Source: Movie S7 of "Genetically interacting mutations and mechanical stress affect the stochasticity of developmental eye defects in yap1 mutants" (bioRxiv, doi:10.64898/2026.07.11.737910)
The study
The authors ask why an eye defect appears in some yap1 nl13/nl13 embryos, or in only one of the two eyes, and not in others. They use live confocal imaging of the forming eye and test genetic and environmental factors.

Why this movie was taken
It belongs to a set comparing wild-type and mutant eyes while the nasal and temporal lips of the choroid fissure, a transient gap on the ventral side of the optic cup, approach each other. The file is labelled only Movie S7; from the text and order it is most likely a yap1 nl13/nl13 eye, but the genotype is not printed. Green: E1-bhlhe40:GFP, marking retinal pigment epithelium (RPE), the outer layer around the neural retina. Grey: HRAS-RFP, outlining cell membranes. Single panel, anaesthetised living embryo, within about 30-56 hours post-fertilisation. The printed clock runs from 0 to 17 h 40 min, about 20 min per frame. Scale bar 20 µm.

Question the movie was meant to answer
How do the RPE, the neural retina and the fissure lips behave over this period?

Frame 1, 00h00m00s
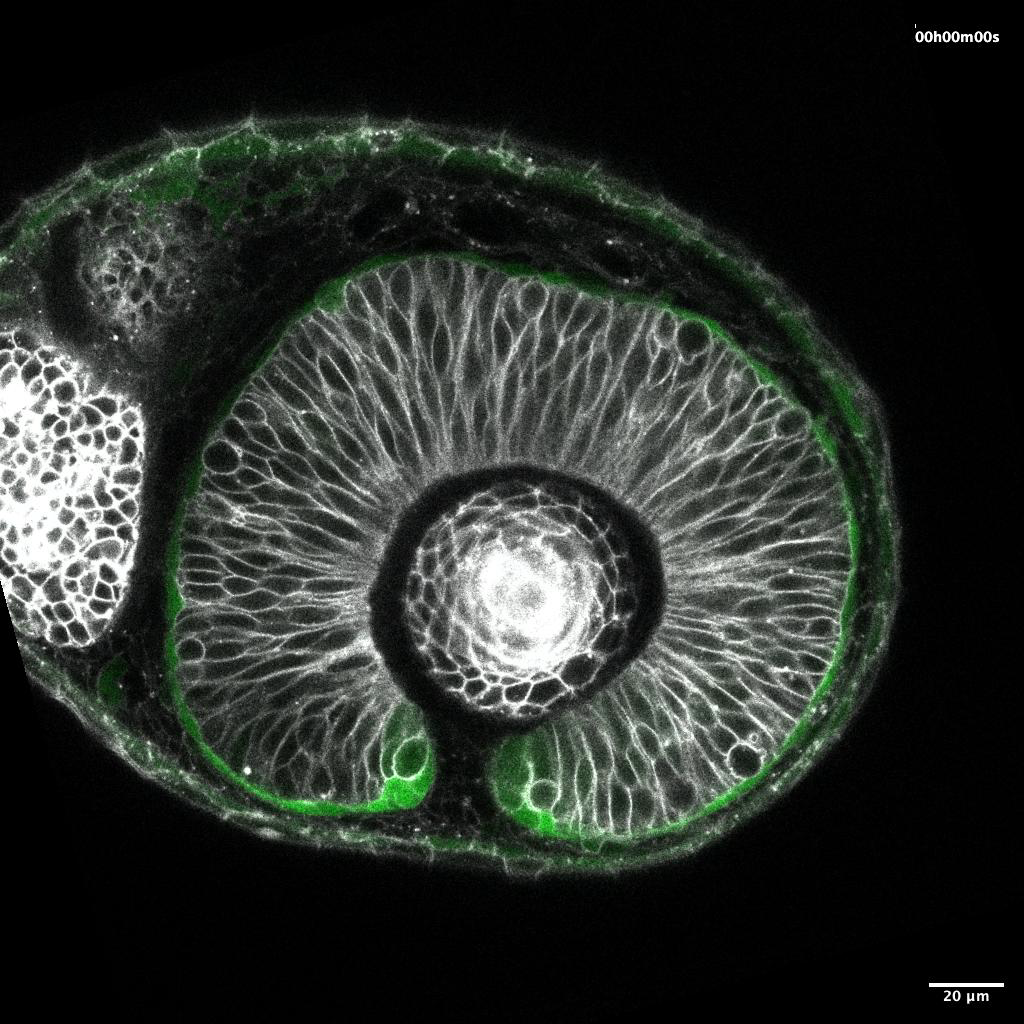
The optic cup is a two-layered organ: a thick neural retina wrapped by a thin RPE, with the lens in its mouth. RPE cells normally flatten and spread around the retina, and other zebrafish work suggests this stretching helps fold the cup (PMC8530511). Ventrally, the nasal and temporal lips of the choroid fissure must meet, remodel their basement membranes and fuse, or a coloboma remains. Yap1, a transcriptional co-activator acting with Tead factors, promotes RPE fate, and its loss can leave RPE cells missing, cause coloboma, or both (PMC4582179). The movie asks whether RPE coverage and lip behaviour go wrong together in this eye, which is probably mutant.

At the start, the retina is still a proliferating, unlayered pseudostratified epithelium. Its slender cells span from the RPE-facing apical side to the basal side near the lens, and rounded cells at the apical edge are probably in mitosis. bhlhe40:GFP shows a very thin RPE around most of the cup, so RPE has been specified and has largely spread, though the signal is faint in places. The fissure is open by roughly 15 µm, with sparse material between the lips, probably periocular mesenchyme. Strongly GFP-positive cells thicken at both lips, with weaker reporter in neighbouring tall cells. Lip epithelium normally bridges squamous RPE and tall retina (PMC5826230), and a companion eye that is probably wild type shows the same gradient, so this pattern alone is not a defect.

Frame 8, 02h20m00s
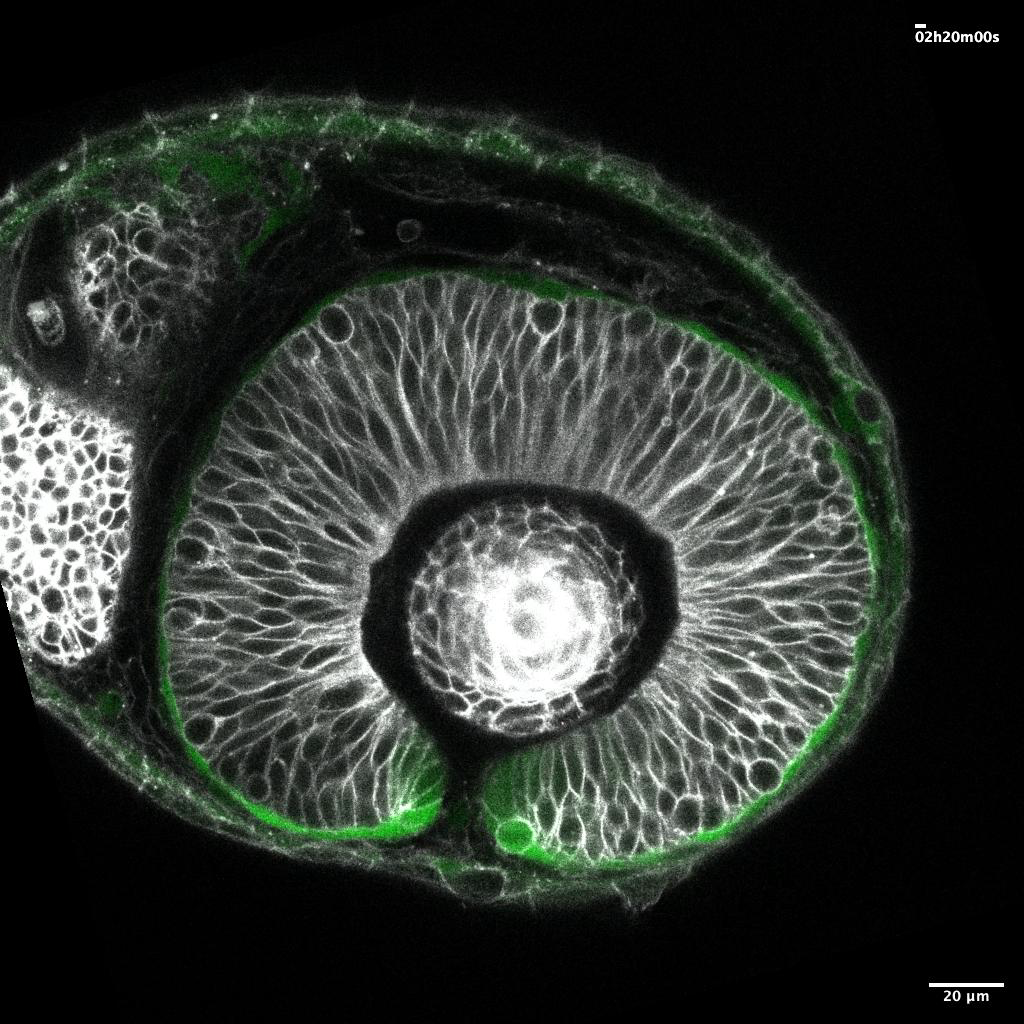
The fissure lips are closing in on each other: the gap has narrowed gradually from about 14–16 to 10–11 µm, with sparse material still between them and no contact yet. Neighbouring head tissue has shifted within the optical section, so a small change of plane may contribute.

Lip cells are also dividing and reshaping. In the lip nearer the densely packed head tissue, rounded GFP-positive cells, probably in mitosis, disappeared within about 40 min, leaving elongated wedges whose apices converge beside the RPE edge. That geometry would help fold the rim inward, though it does not show that these cells generate the force. In the opposite lip, a cluster of rounded cells appears at 1 h and is gone 20 min later, and a rounded, strongly GFP-positive cell is present now. Such rounding fits other zebrafish work, in which proliferation accompanies fissure closure (PMC5826230).

Apical rounding also recurs throughout the retina, and the cup is about 4–5% wider, consistent with proliferative growth. RPE remains thin, still faint dorsally toward the head tissue, with graded weak GFP persisting in both lips. Beneath the fissure, the thin surface tissue has begun to thicken slightly, with a few larger cells outlined from about 1 h 40 min.

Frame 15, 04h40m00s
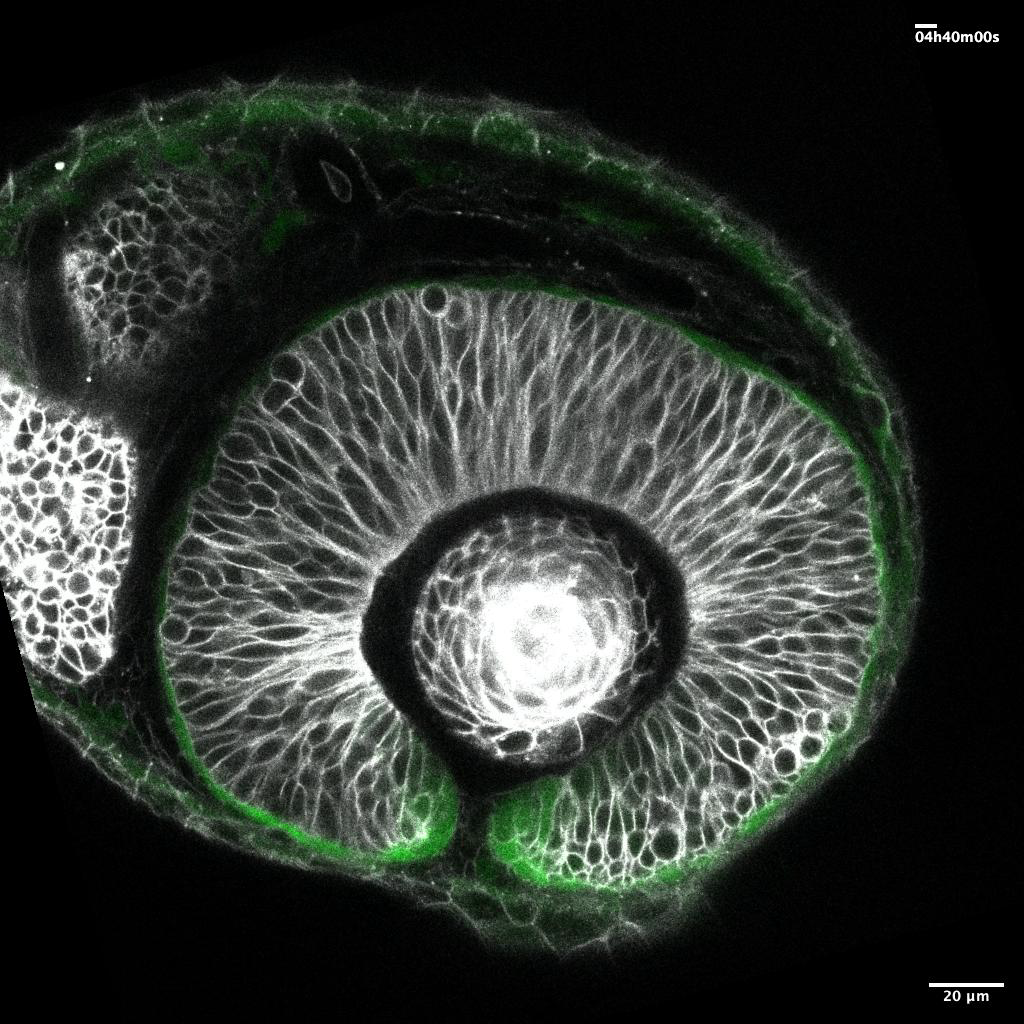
The fissure lips are still approaching, but more slowly: over 2 h 20 min the gap narrows only from about 10 to 8–9 µm, with sparse material still between the lips and no contact. Over this interval the lips mainly reshape, each becoming a blunter, rounder fold.

Cell division probably contributes. The rounded GFP-positive cell in the lip farther from the dense head tissue is soon gone, leaving a row of tall GFP-positive cells. The opposite lip later gains its own rounded cell, which is smaller or less regular 20 min on, probably dividing. From about 4 h, small polygons line the far lip's apical edge, so that lip is curving through the section and its cells are cut more obliquely.

The surface tissue below the far lip is changing too. It thickens from about 11 to 17 µm as large, membrane-outlined cells, probably epidermal, fill it. This could be local swelling or tissue pushed outward by the growing lip; the markers cannot say which.

Elsewhere, RPE stays thin and continues around the lips where visible, and the retina keeps proliferating without layering. Weak GFP spans the tall lip cells toward the vitreous, which may have moved around the rim carrying stable GFP.

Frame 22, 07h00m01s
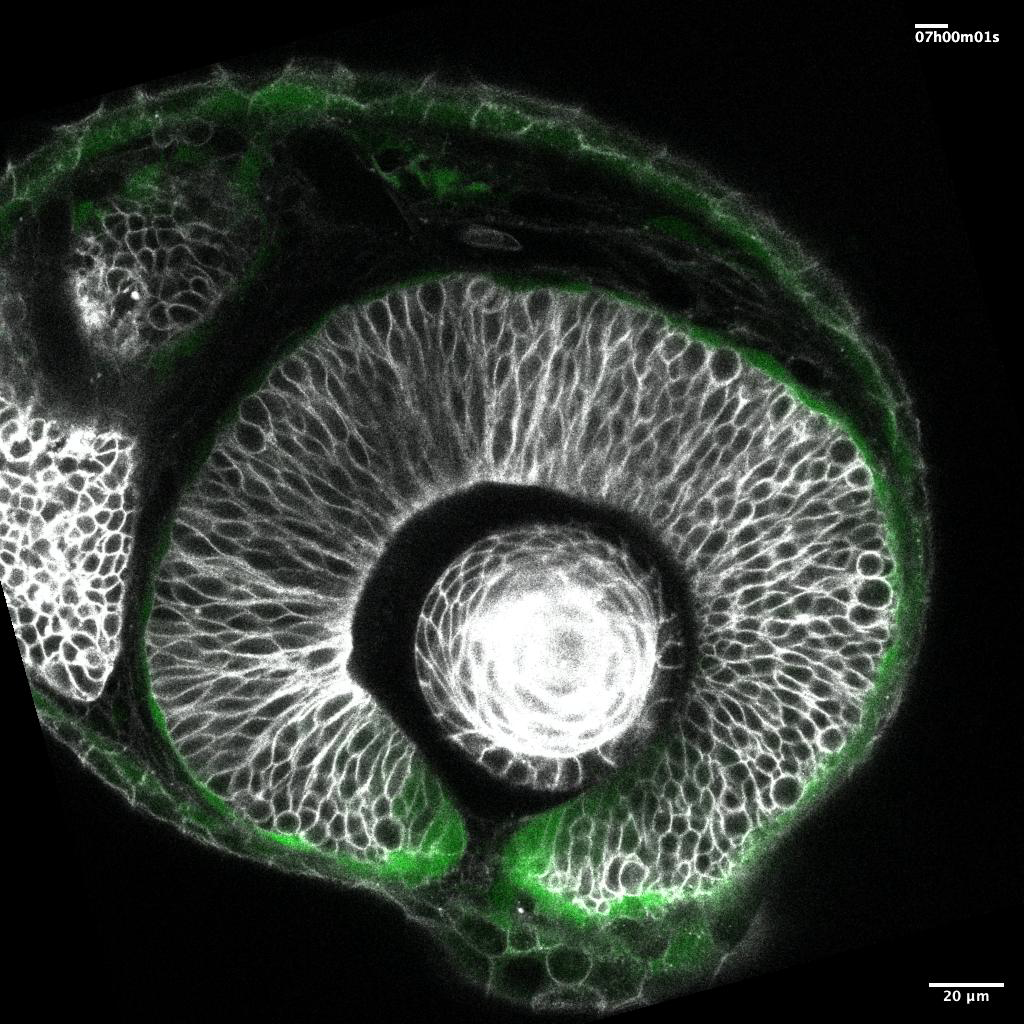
Lip approach has stalled and the lip farther from the head tissue begins to bulge ventrally instead. The gap dips to about 7 µm at 6 h, then returns to 9–10 µm, so there is no net closure over 2 h 20 min. Sparse material, probably mesenchyme, still separates the lips.

The far lip's outer face moves about 8 µm ventrally, and the surface tissue beneath it swells further, from about 17 to 25 µm, with large rounded cells. The RPE on that face, a fairly even thin band at 4 h 40 min, is broken into thick, jagged GFP-positive clumps by 7 h. This could reflect RPE cells retracting or dying, or an oblique cut through a curving sheet. In a companion eye that is probably wild type, the surface tissue stays thin and the RPE smooth at a similar clock time, so the bulging is not simply normal growth. Retinal cells far from the head tissue look rounder in section, so tilt may exaggerate it.

Both lips remain active. Around 6 h, rounded cells appear in each, and RPE beside the lip nearer the head tissue bulges, then becomes an even but thick band by 6 h 20 min. Zebrafish RPE rarely divides at these stages (PMC8530511), so there the rounding may be a shape change. The cup is about 5% wider, so growth alone is not closing the fissure.

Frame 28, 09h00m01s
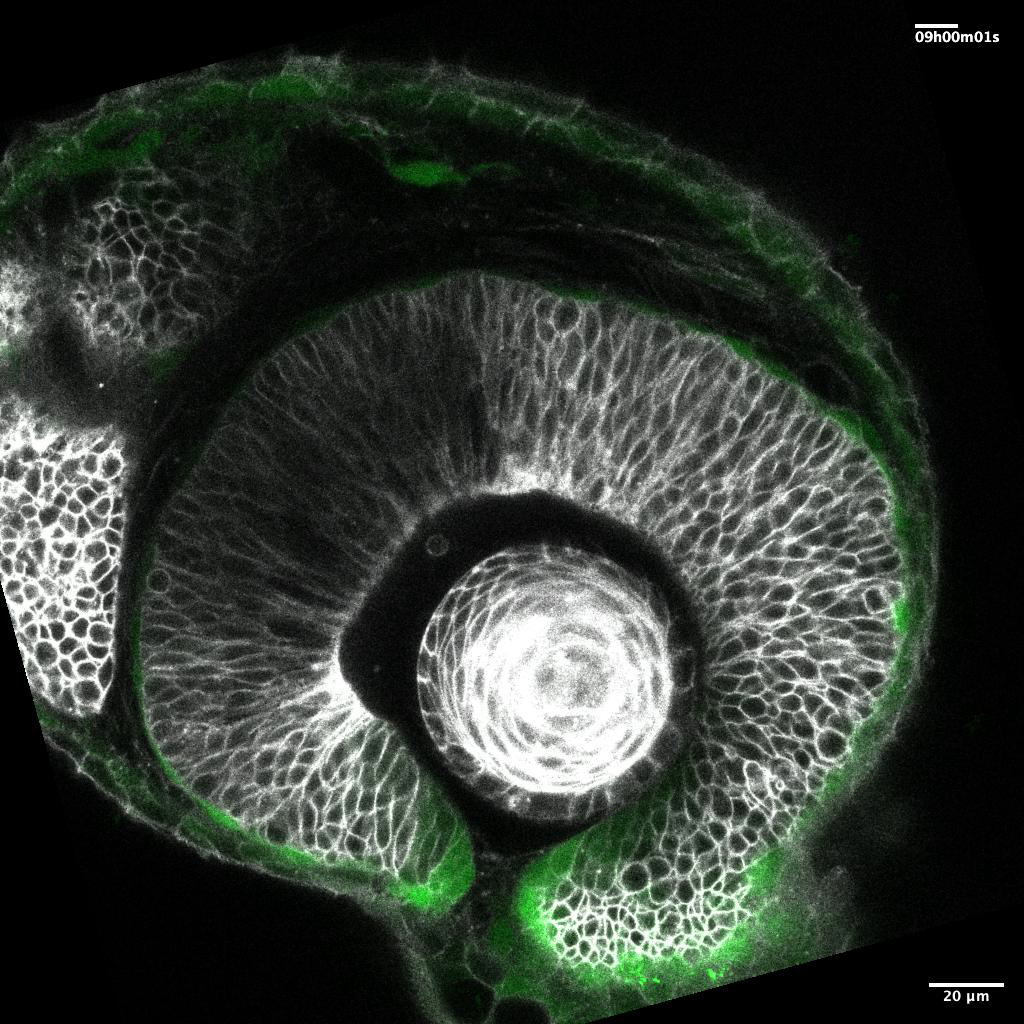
The far lip keeps bulging ventrally and the fissure is still not closing. About 10–12 µm separates the lips, with sparse material between them and no contact. Meanwhile the far lip's outer face advances roughly 15 µm, more than the lens edge beside it does, and it nearly reaches the end of the field. Large polygonal cells, many weakly GFP-positive, fill the swollen surface tissue beneath it.

RPE over this bulge no longer forms an even sheet. From 7 h 20 min it is a ragged band of clumps, and by 9 h GFP-positive patches flank a honeycomb of tightly packed retinal apices. A grazing cut across the apical surface explains the honeycomb, so no true gap can be claimed, but RPE cells pulled apart or lost over the expanding lip would look similar. RPE on the rest of the cup stays thin.

The lips keep dividing. Around 8 h 20 min, a rounded GFP-positive cell, probably mitotic, appears in the lip nearer the head tissue, then gives way to wedge-shaped cells. Several large round cells line the opposite lip at about the same time.

The cup is about 3% wider and the lens about 5%. Dorsal RPE looks fainter toward the head tissue, but retinal membranes dim there too, suggesting shading rather than RPE loss.

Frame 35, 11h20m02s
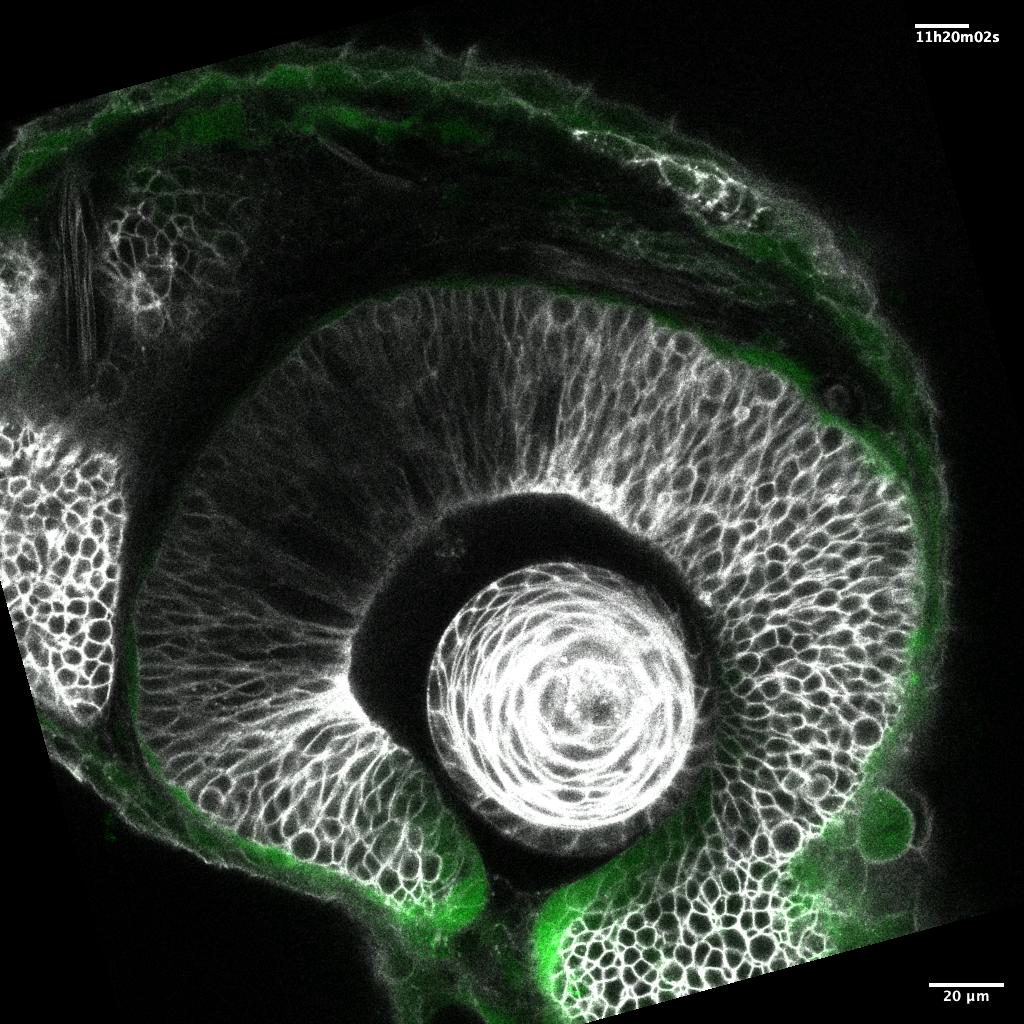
The far lip now bulges past the ventral end of the field, and the lips are farther apart: the gap reaches about 12–13 µm. Sparse, probably mesenchymal material remains inside, including a weakly GFP-positive cell pressed against the far lip. A similar cell lies in the fissure of a companion eye that is probably wild type, so it need not be a stray RPE cell.

The far lip's fine honeycomb gives way to larger polygons continuous with the retina, so the section now crosses cell bodies of an expanding ventral retina. The other lip's elongated cells also become small polygons. Changing tilt could add to the widening, but the displaced outline of the lip and the swollen tissue around it favour real outward growth.

RPE on the far flank becomes irregular. A thick patch higher up thins by 11 h 20 min, consistent with flattening. Lower down, where the retinal outline is notched, a GFP-positive cell swells between 10 h 40 min and 11 h 20 min into a sphere about 16 µm across that protrudes outward. It is much larger than the rounded mitotic cells nearby, so swelling or detachment of an RPE or surface cell is as likely as division.

Large round cells, probably mitotic, recur in the far lip from about 9 h 20 min. The cup is about 2% wider and the lens about 5%, so tissue growth is not bringing the lips together.

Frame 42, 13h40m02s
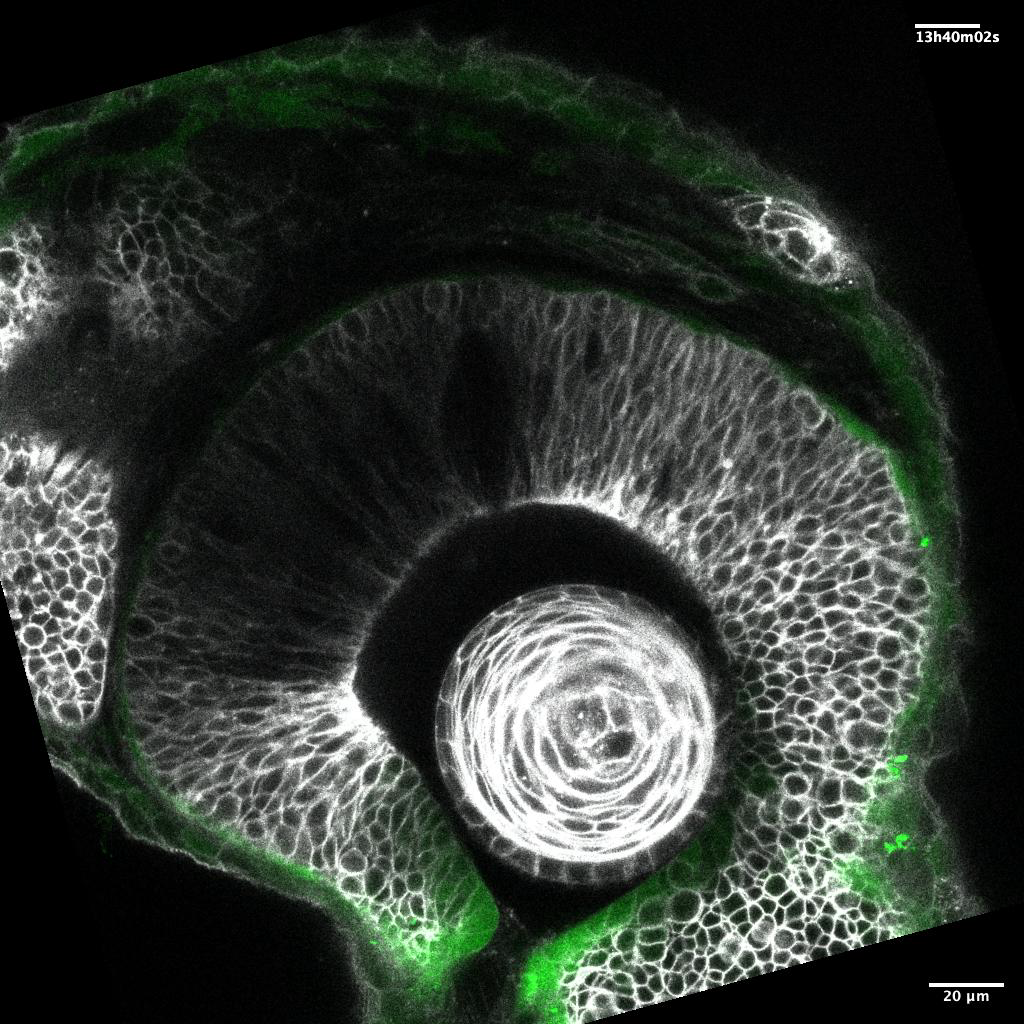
The fissure lips are drawing together again, with a blood vessel probably running between them. The gap falls from about 12–13 to 10 µm as both lip edges advance a few micrometres, so the earlier stall was not a fixed arrest; tilting of the section could exaggerate the gain. From about 12 h 20 min a dark oval lumen lies between the lips, soon crossed by thin oblique streaks that change from frame to frame. Fast-moving blood cells smeared by scanning would look like this, so part of the intervening tissue is probably a perfused hyaloid vessel.

The lip nearer the head tissue regains tall GFP-positive cells, while large round cells, probably mitotic, recur in the other. On the far lip's outer flank, the swollen GFP-positive cell is gone within 20 min, leaving broad GFP-positive cells between the notched retina and the surface. It may have respread, burst or left the plane; division is possible but not seen. RPE higher on that flank thins to a line.

Intense specks collect on the far flank from about 13 h. They could be pigment-cell granules, autofluorescence or engulfed GFP-positive debris, rather than stronger reporter expression.

The cup and lens section each widen about 3%, and the vitreous space behind the lens enlarges. The retina remains unlayered.

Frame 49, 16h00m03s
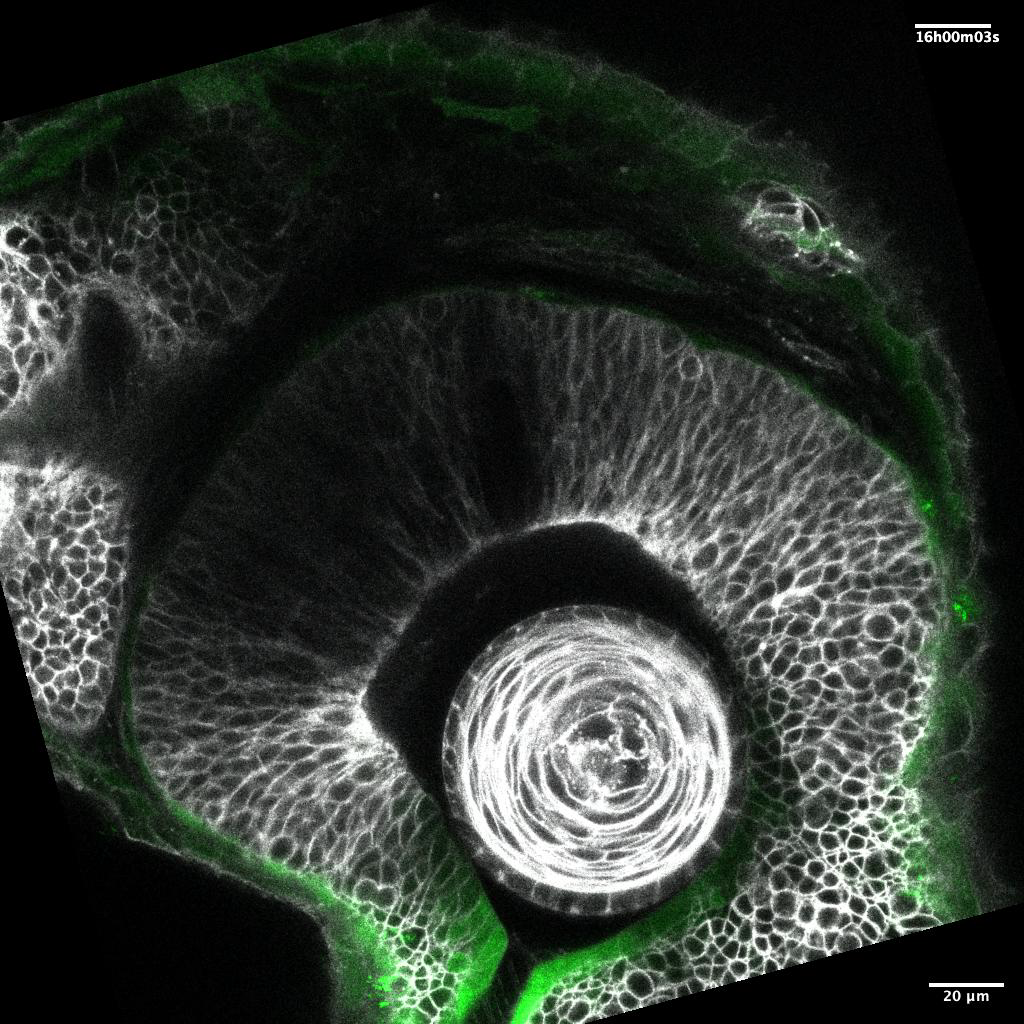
The fissure lips continue to approach and now also line up. Their rounded edges have become two nearly parallel, GFP-positive faces bordering a narrow slot, which falls gradually from about 10 to 7 µm. No contact is visible. Streaks of probable blood cells still cross the slot, while the dark lumen narrows as the two faces close over it. In other zebrafish eyes, closure pushes the hyaloid artery to the ventral surface (PMC5826230), and that process may be starting here.

Broader facing surfaces could prepare a longer zone for fusion, but markers for basement membrane would be needed to show that remodelling. Both lips now run out of view ventrally, so drift of the plane could contribute. GFP stays strong along the fissure-facing sides and weaker beside the lens, as in the probable wild-type eye while its lips close.

On the far flank, the bright specks change position and some now lie outside the retinal edge; others appear beside the lip nearer the head tissue from about 15 h. This favours mobile periocular pigment cells or phagocytes carrying debris over RPE reporter expression.

The lens section widens about 3%, against 1–2% for the cup, and its central fibres look more irregular. The retina still contains rounded apical cells, probably mitotic, and is unlayered.

